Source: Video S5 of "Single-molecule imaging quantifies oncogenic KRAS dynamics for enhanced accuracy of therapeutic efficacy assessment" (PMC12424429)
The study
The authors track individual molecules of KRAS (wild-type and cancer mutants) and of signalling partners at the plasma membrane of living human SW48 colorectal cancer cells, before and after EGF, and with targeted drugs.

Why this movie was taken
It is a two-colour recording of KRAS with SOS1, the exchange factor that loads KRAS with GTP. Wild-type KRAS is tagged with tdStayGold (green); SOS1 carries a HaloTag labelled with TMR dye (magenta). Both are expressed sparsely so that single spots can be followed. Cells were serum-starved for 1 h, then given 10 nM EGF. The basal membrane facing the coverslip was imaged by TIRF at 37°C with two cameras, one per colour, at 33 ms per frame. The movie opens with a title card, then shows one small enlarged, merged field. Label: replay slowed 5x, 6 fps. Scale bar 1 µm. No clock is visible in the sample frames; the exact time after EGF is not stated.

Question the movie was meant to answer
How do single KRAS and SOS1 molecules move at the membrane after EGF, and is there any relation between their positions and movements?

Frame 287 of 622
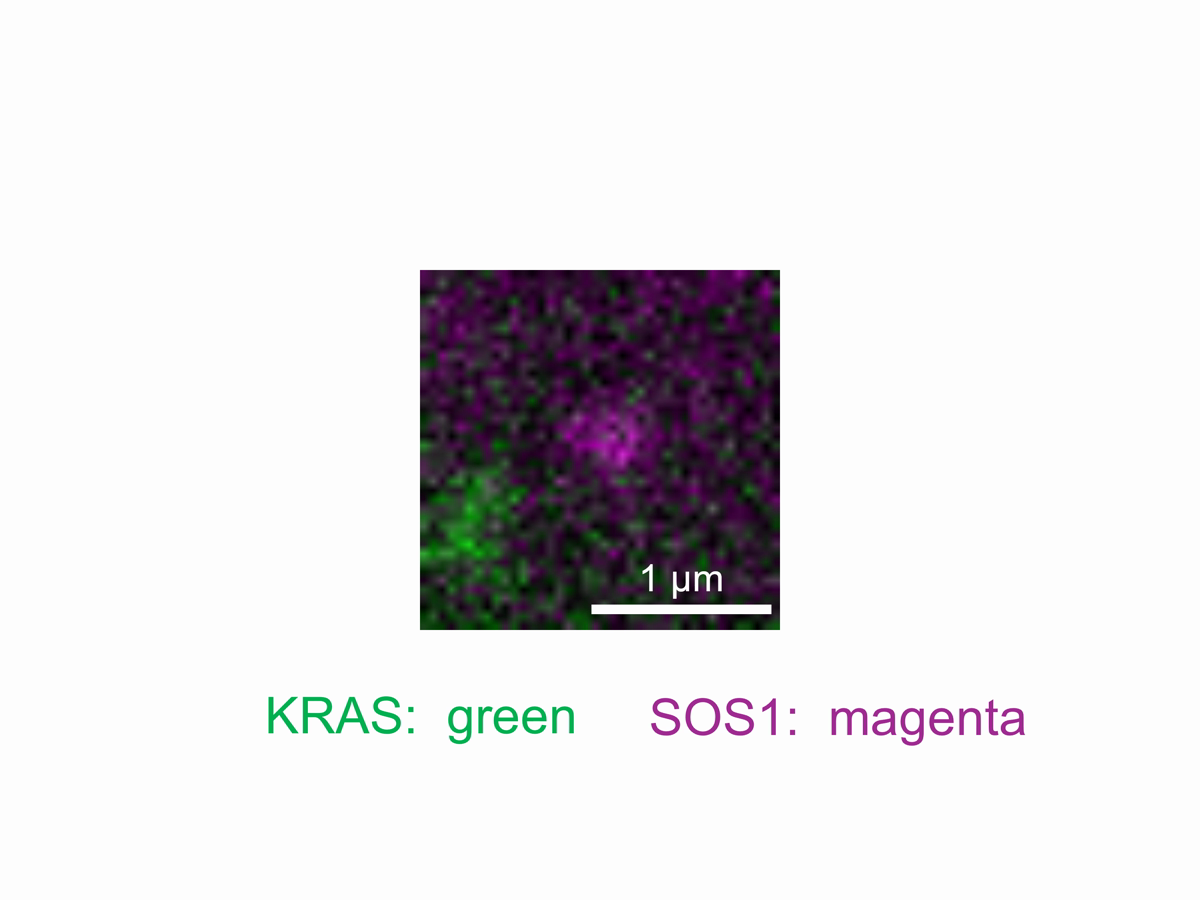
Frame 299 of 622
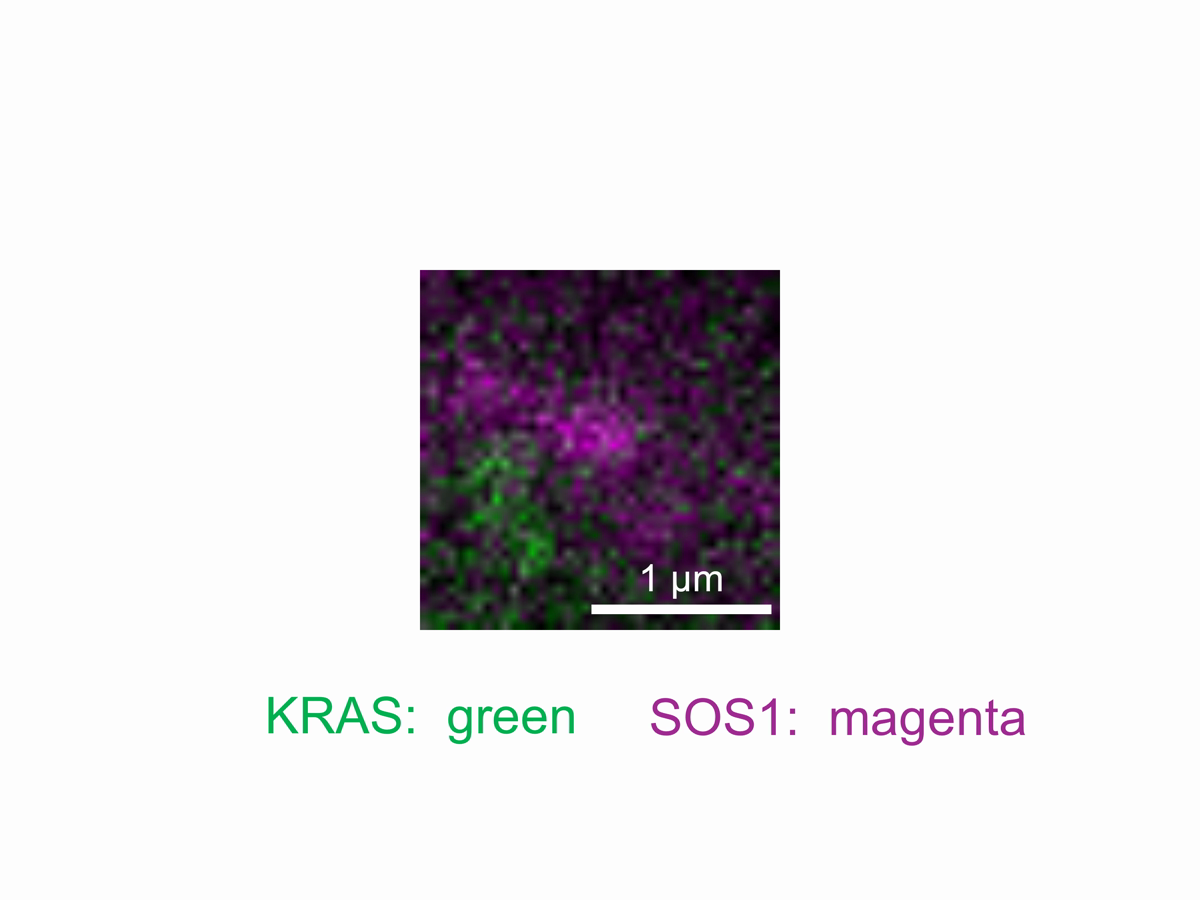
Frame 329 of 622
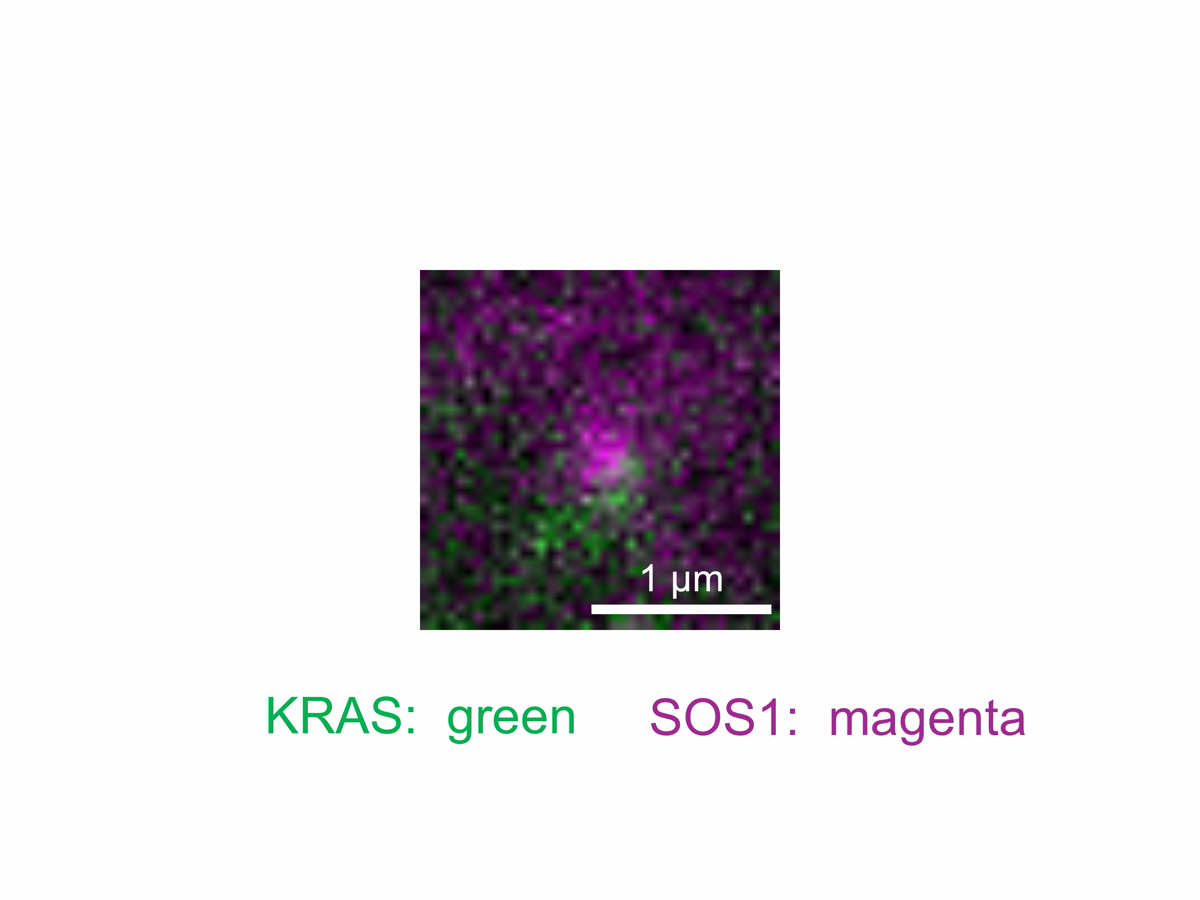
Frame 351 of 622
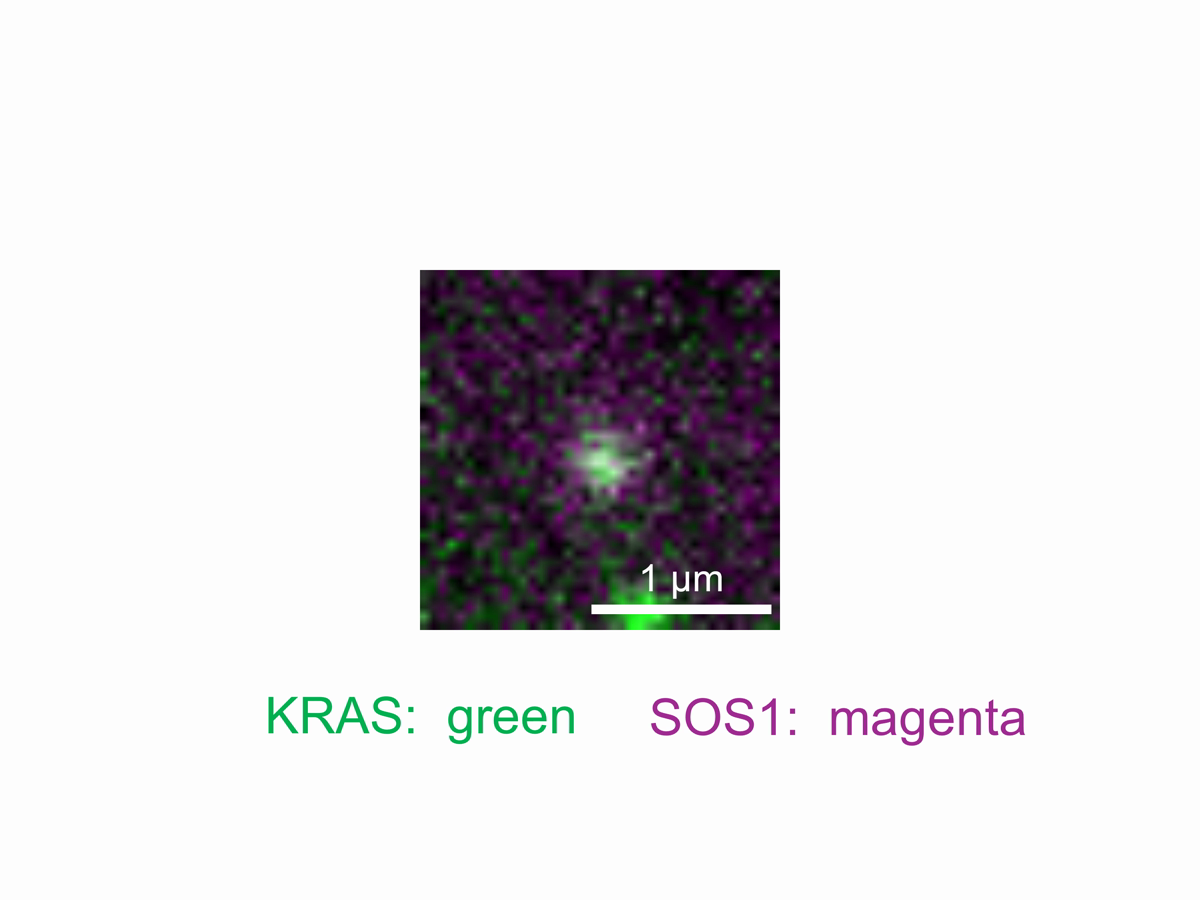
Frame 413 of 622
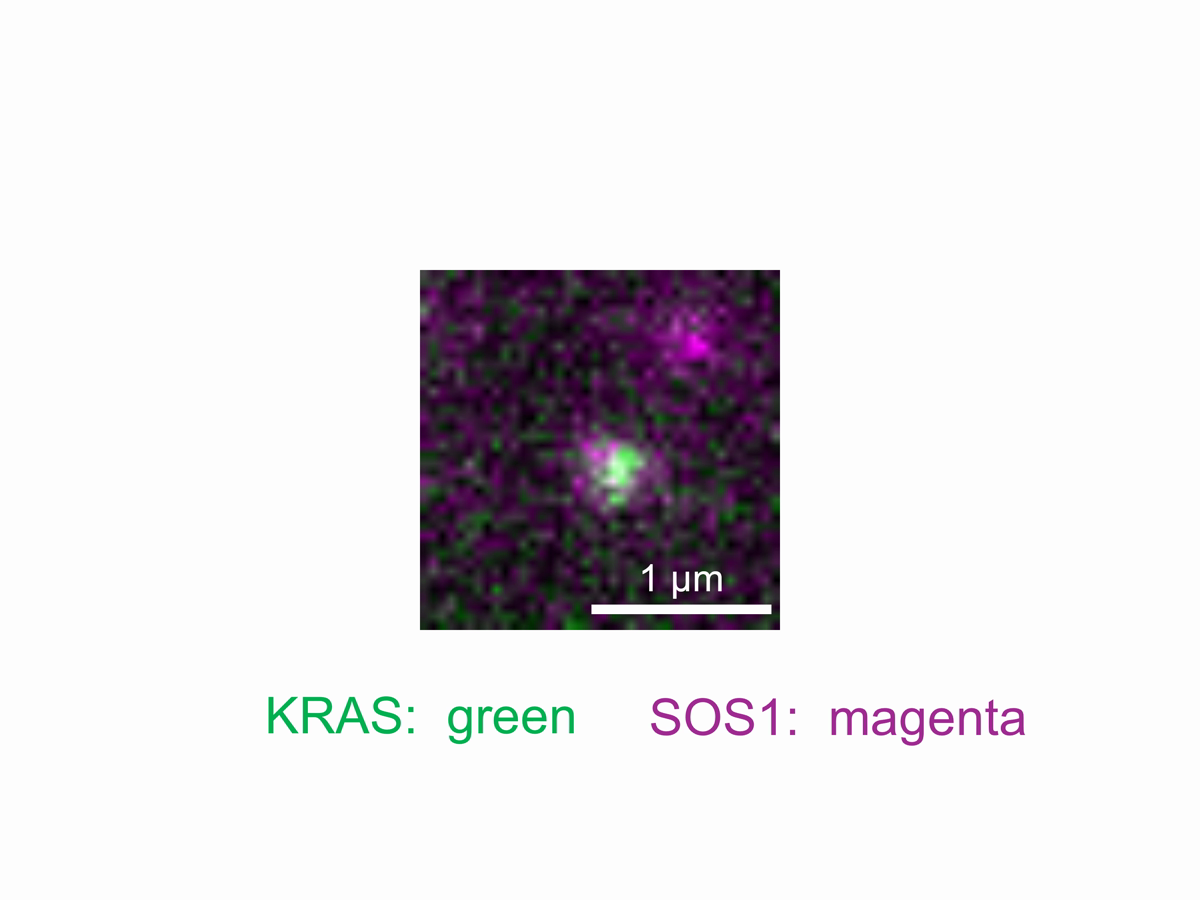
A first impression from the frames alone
Ordered capture and release: SOS1 lands first, KRAS joins and takes on its slow motion for about 0.3 s, then leaves alone. Seen: SOS1 is distinct and slow by frame 287. KRAS reaches it at 329, is co-centred by 349-351, stays overlapped for about nine exposures with greatly shortened steps, and then leaves by 454-465 while SOS1 persists. The background describes exchange but not this order, or that the anchor survives losing KRAS. Inference: this KRAS was not SOS1's sole anchor, and one SOS1 can be left ready for another RAS. The shared slowing is better evidence of a complex than overlap alone. KRAS joined only about 0.2 s after SOS1 appeared, so the contact may be unproductive or allosteric rather than catalytic. This is one event in a field probably chosen to show it.

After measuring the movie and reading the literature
KRAS briefly docks on waiting SOS1, then leaves
In the one event shown, a slow SOS1 molecule is already at the membrane when a fast KRAS molecule stops on it, moves with it for about 0.3 seconds and then leaves while SOS1 stays, and the source paper itself uses this event as its example.

First, what cannot be tested. This is one author-selected event. Order over many events, nucleotide state and SOS1 mutants are absent from the movies, so neither cause nor generality can be judged.

KRAS slides along the inner membrane and is loaded with GTP by SOS1. The claim was of ordered capture and release: SOS1 first, KRAS joins, slows, leaves alone. That event is there. Each 33 ms exposure is repeated about ten times. SOS1 is distinct from frame 277 and stays to the end. KRAS streaks in at 329 and is centred on it from 339 to 423: nine exposures, 0.30 s, all within 50 nm. By 455 it is 680 nm away. It is the one sustained contact of three entries to this SOS1; the neighbouring SOS1 had none.

KRAS slows about 60-70-fold and recovers. More telling, the two spots step together: correlation 0.90, exact permutation 2/40320, and 2/5040 without the largest step. Twenty-one shifted windows reach at most 0.43, leakage is near zero, and the KRAS-BRAF pair gives -0.01, with the order reversed.

Several measurements weaken this. SOS1 was about 2.4-fold more mobile before contact, though dim then. A smoothed-peak estimate gives 0.76, and one BRAF window reaches 0.62. An edge KRAS is slow without a visible SOS1, and its x steps correlate 0.59 with SOS1's over five steps, although treating that as drift worsens the match. SOS1 brightens briefly at 393-403.

A shared complex remains the best reading of this event, about 75%. Whether it is direct binding or a common scaffold is untested. This labelled KRAS was not SOS1's only anchor; that is seen once. Anchoring by EGFR-Grb2 is plausible, and the paper says SOS1 co-diffuses with EGFR through Grb2, but an unlabelled RAS would look identical. That contact came too early to be catalytic is unsupported.

The source paper already uses the event. Figure 6C marks SOS1 first, joint arrows, then separation; Figure 6B plots a 0.33 s trap with SOS1's track running beyond it; the model draws the same order. Traps of about 0.3 s are typical there. SOS1 outlasting KRAS is plotted, not discussed in the passages read. Serial Ras turnover by one SOS and several-domain anchoring are established elsewhere.

What is left is a co-motion number for a published event, plus a weak hint of a second contact at 497-507 that ordinary diffusion largely explains. Low interest.

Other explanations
1. Both molecules confined independently by one small zone or platform (about 20%). For: an edge KRAS is slow at 339-393 without a visible SOS1. Against: stepwise co-motion over about 130 nm with about 10 nm spread would need the zone to move.
2. Chance overlap (under 1%; selection by the authors raises this). Against: a free walker starting at contact stays within 240 nm for 8 further exposures with P about 2.5e-5 at D = 1.4 and 0.003 at D = 0.5 µm²/s.
3. Leakage, common drift or registration (about 3%). Against: leakage near zero; edge-KRAS drift correction makes the fit worse. For: the edge KRAS and SOS1 x steps correlate 0.59 on five steps. Drift cannot stop a fast KRAS.
4. The captured KRAS is not the approaching one (about 15%, compatible with the main reading). A second KRAS is faint at the bottom edge at 329 while the streak is already next to SOS1, favouring the approaching molecule.
5. A second SOS1 joined or replaced the first during contact. SOS1 signal rises at 393-403 then returns; no separate spot is seen at the centre, so unlikely but not excluded.
6. Order set by labelling. Departure is real, since KRAS is seen moving away at 433-455. Arrival relative to unlabelled partners cannot be known.

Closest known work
PMC12424429 (opened; the source, nearest): same event, order, slowing and duration. Left as new: only the co-motion measurement on this one event.
PMC5658395 (opened, passages): single SOS molecules on living cells after EGF have complex dwell times attributed to several membrane-association domains; no simultaneous RAS colour in the passages read.
PMC5414354 (opened, passages): lipids, Grb2 and allosteric Ras hold SOS, and one SOS processively exchanges many Ras; reconstituted membranes.
PMC11480760 (opened, passages): hundreds of Ras per SOS binding event, with tens of seconds to release autoinhibition; reconstituted; cannot decide whether this contact was catalytic.
PMC7060040 and PMC9593252 (abstract openings only): KRasG12D immobile domains; NRas-BRAF co-clusters after EGF. Different partners.

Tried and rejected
Bleed-through as the cause: rejected. Last large step driving the correlation: rejected, 0.85 without it. Any slow SOS1 track would correlate: rejected, 21 shifted windows at most 0.43. Common drift: disfavoured, not eliminated. Brightness as proof of KRAS identity: dropped; aperture signal is 218-291 before and 419-541 bound, which blur or a change of molecule could both give. Unchanged SOS1 mobility before contact: withdrawn, the value was about 2.4-fold higher. Return visit as rebinding: weak. BRAF movie as a repeat: rejected. Non-catalytic contact: not testable.

